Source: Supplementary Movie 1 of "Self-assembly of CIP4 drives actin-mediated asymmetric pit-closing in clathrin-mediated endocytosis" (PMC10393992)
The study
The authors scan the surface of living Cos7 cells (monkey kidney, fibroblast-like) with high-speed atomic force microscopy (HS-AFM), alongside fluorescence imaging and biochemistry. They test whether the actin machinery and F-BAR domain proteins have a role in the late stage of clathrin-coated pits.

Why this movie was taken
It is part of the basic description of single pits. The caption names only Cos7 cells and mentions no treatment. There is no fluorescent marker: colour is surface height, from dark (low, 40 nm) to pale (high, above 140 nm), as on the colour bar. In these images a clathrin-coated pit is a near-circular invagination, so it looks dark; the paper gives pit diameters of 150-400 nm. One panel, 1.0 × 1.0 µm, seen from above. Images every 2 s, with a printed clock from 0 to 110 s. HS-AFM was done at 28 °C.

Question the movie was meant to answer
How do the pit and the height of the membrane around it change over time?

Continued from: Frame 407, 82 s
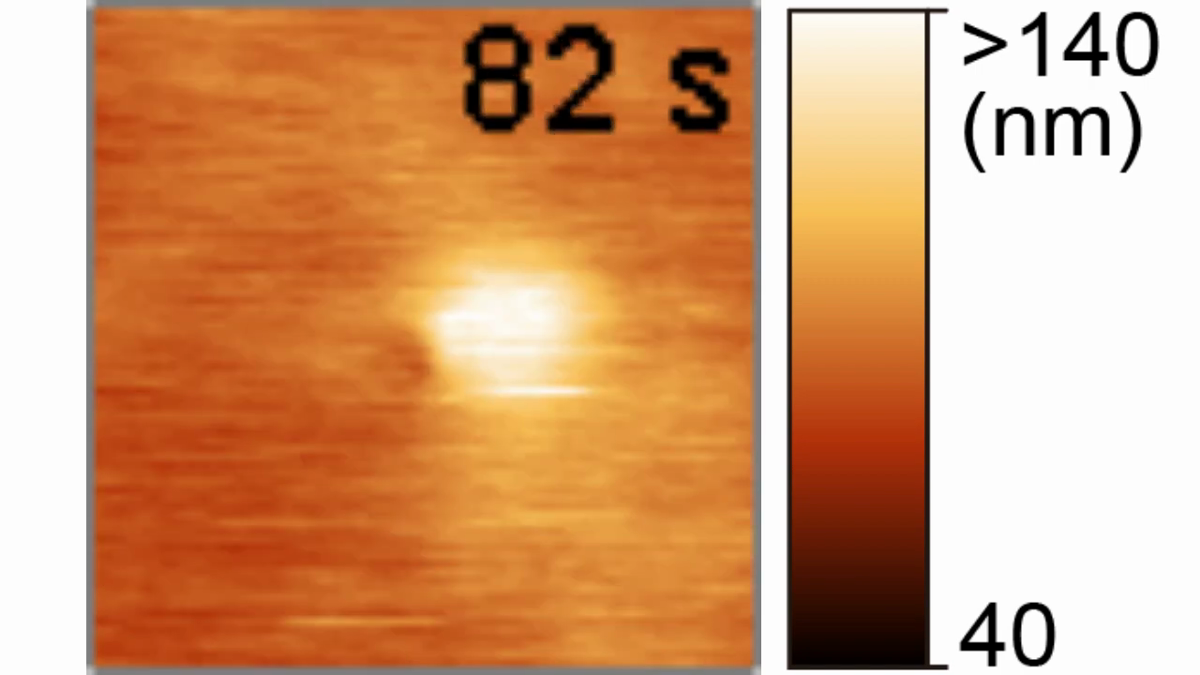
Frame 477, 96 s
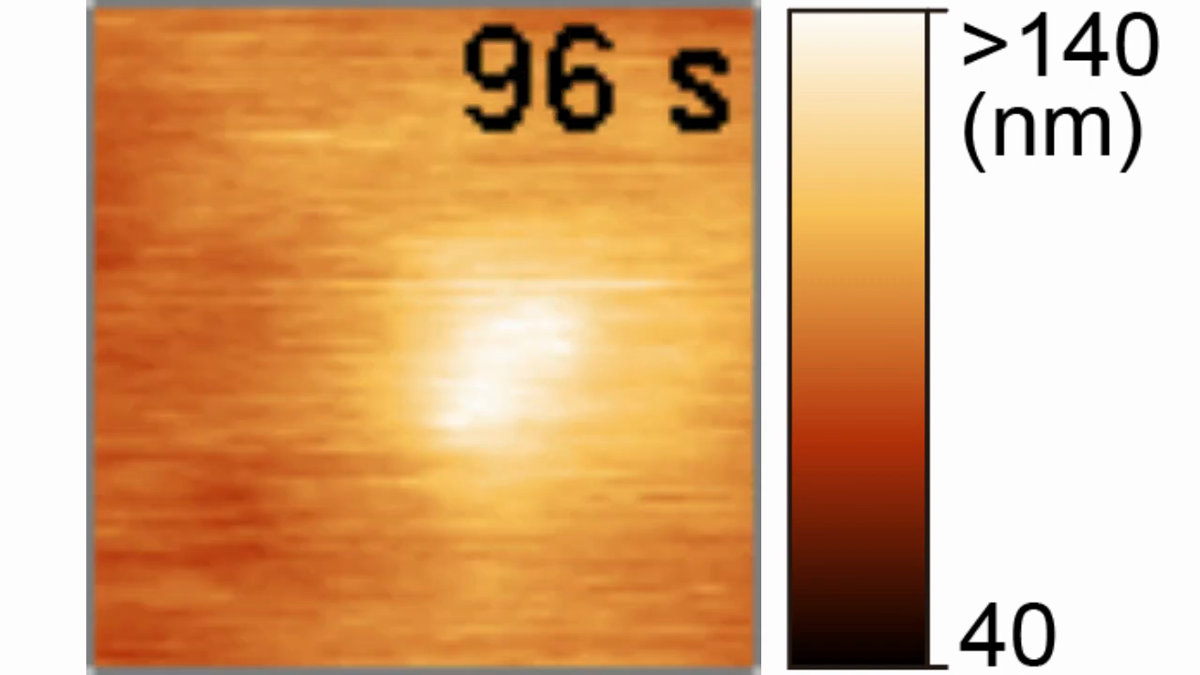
The membrane finishes sealing off the pit from outside, and the swelling then peaks and begins to subside. The cap sweeps around the last gap, which shrinks to a notch at 84 s and is gone by 86 s. Coverage therefore takes about 6-8 s from the first clear swelling, starting on one side and ending on the other. The area at the top of the scale grows to about 300 × 200 nm at 88 s and holds through 92 s. The raised skirt around it keeps spreading meanwhile: membrane above 110 nm widens from about 460 nm at 88 s to 535 nm at 92 s, and the field beyond rises a few nanometres. From 94 s both shrink, and by 96 s the cap has sunk to roughly 130-138 nm.

Actin probably kept pushing until about 88-92 s. In earlier Cos7 recordings the actin signal peaked about 2.5 s after closure (PMC5953504), close to the cap's maximum here. The network may now be disassembling, as cofilin-driven turnover would allow, or relaxing, letting the membrane settle. The peak is clipped by the scale, so the summit's decline may have begun earlier.

No opening has reappeared as the cap sinks, which favours real closure over a temporary lid. With the membrane still raised, however, a covered pit remains possible, and scission is not shown.

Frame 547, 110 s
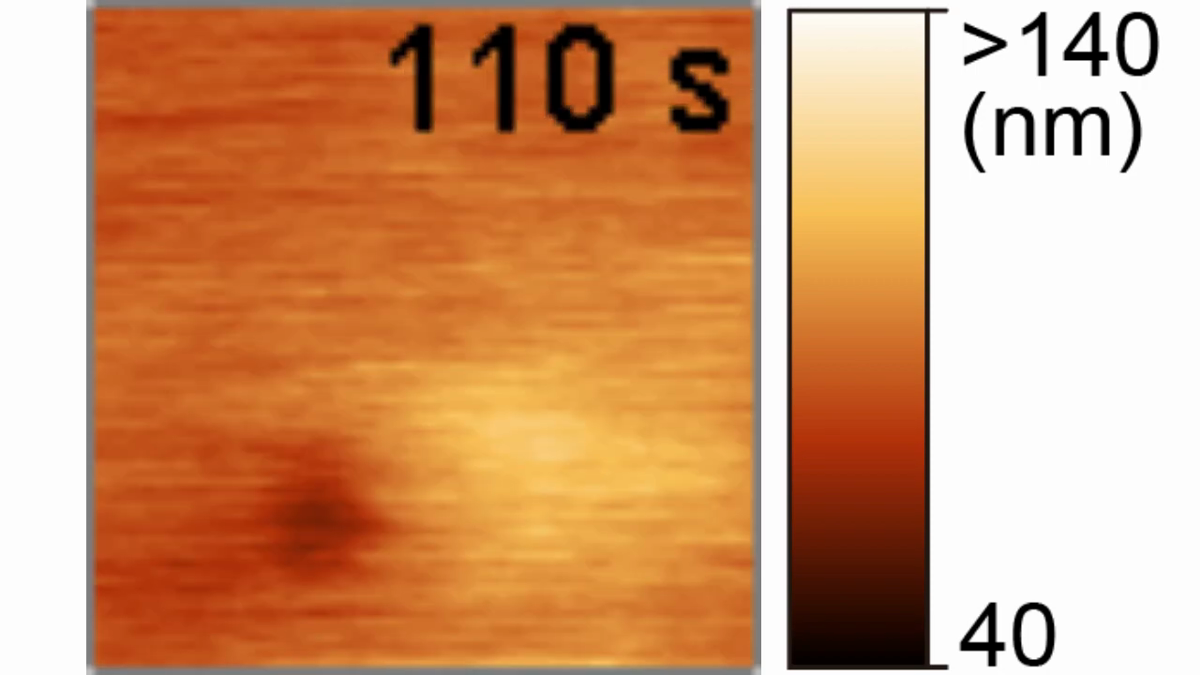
The membrane settles toward its resting height over the closed pit, and no opening returns. The cap sinks from roughly 138 nm at 96 s to 125 nm at 102-104 s and 115-117 nm at 106 and 110 s, with one higher scan of about 124 nm at 108 s, leaving a broad mound some 25-30 nm above its surroundings. This decline is much slower than the 2 s rise, as expected if actin assembly is followed by gradual network disassembly, though passive relaxation would look similar. In earlier work, pits closed by capping tended not to re-open (PMC5953504). Sustained closure makes a temporary lid less likely and fits a completed endocytic event, but scission itself remains unseen beneath the remaining mound.

Meanwhile, a second spot of membrane sinks about 450-600 nm from the mound's centre. Already faint at 96 s, some 10 nm below its surroundings, it deepens to about 13-17 nm by 98-104 s and about 20 nm by 106-110 s, when it reads 60-67 nm. It coexisted with the intact cap and lies far from it, so it is not the original pit reopening. The two lie closer, about 380 nm, in the final scan, where the mound's outline has also shifted. The dip is roughly 150 nm wide or more, nearer to clathrin-coated pits than to caveolae (80-120 nm; PMC5953504). It is probably a new or newly exposed clathrin-coated pit, although without a clathrin marker another type of invagination is possible.

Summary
In clathrin-mediated endocytosis, a clathrin coat bends the plasma membrane inward, the neck narrows, and dynamin frees a vesicle. The probe sees only the outer surface, so coat, actin and F-BAR proteins are inferred here. This Cos7 pit was already open at 0 s, about 200 nm wide. Its mouth widened to about 240 nm by 10 s, and its core deepened by 24 s, probably as the coat matured. It then stayed open at about 240-265 nm for some 50 s, apart from a one-scan shallowing at 46 s that affected the whole field and recovered. The mouth narrowed from about 240 nm at 76 s to 185 nm at 80 s. At 80 s, membrane had risen 25-30 nm along one edge; by 82 s a cap covered nearly the whole mouth, and by 86 s no gap remained. The cap was largest at 88-92 s, then sank to about 115 nm by 110 s. Branched actin, perhaps recruited by F-BAR proteins, would explain this fast one-sided swelling, followed by slower network disassembly. A second dip appeared nearby from about 96 s.

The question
The movie answers the question clearly for this pit's late stage. The pit widens and deepens (0-24 s), stays open with no lasting rise confined to its rim (24-76 s), and narrows (76-80 s). Surrounding membrane swells from one side and closes over it (80-86 s), exceeding 140 nm before subsiding (from about 94 s). Narrowing shows one scan before the clear swelling, but that side may already be slightly raised, so the two cannot be separated; the swelling accompanies final closure. The answer is partial overall: initiation was missed, heights are clipped at 40 and 140 nm, the membrane had not fully settled, and this is one pit. Actin's role and scission are not shown. A cap is also not obligatory: in another movie of the study (Supplementary Movie 3) a pit disappears between scans with no cap seen.

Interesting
First, closure is one-sided: membrane rises at one edge at 80 s and the last gap closes opposite. Actin machinery may assemble on one side of the neck, as N-WASP and Arp2/3 do in human stem cells (PMC9217951). The asymmetry is clear; its cause here is uncertain. Simultaneous HS-AFM and fluorescence of Arp2/3 or CIP4, with the scan direction rotated, would test whether the marker sits under the swelling edge.

Second, the surface over the pit centre rises at least 80 nm in 2 s but is still settling about 20 s after its peak. In earlier Cos7 work, Arp2/3 inhibition cut capping from 56% to 3% of pits, and actin began to build up about a minute before closure (PMC5953504). The fast rise may therefore be a late release of force by actin already present, rather than wholly new assembly. That is a guess, and passive relaxation could explain the slow fall. Slowing cofilin should prolong the mound if disassembly sets its decline.

Third, a new dip forms roughly 450-600 nm from the mound (about 380 nm in the last scan) while the mound persists. Endocytic hot spots about 400 nm across have been described (PMC5953504), so the dip lies near or beyond the edge of one; it could reuse local components or be coincidence. The dip is clear, but its identity and link are not. Clathrin labelling and spacing statistics over many pits would tell.

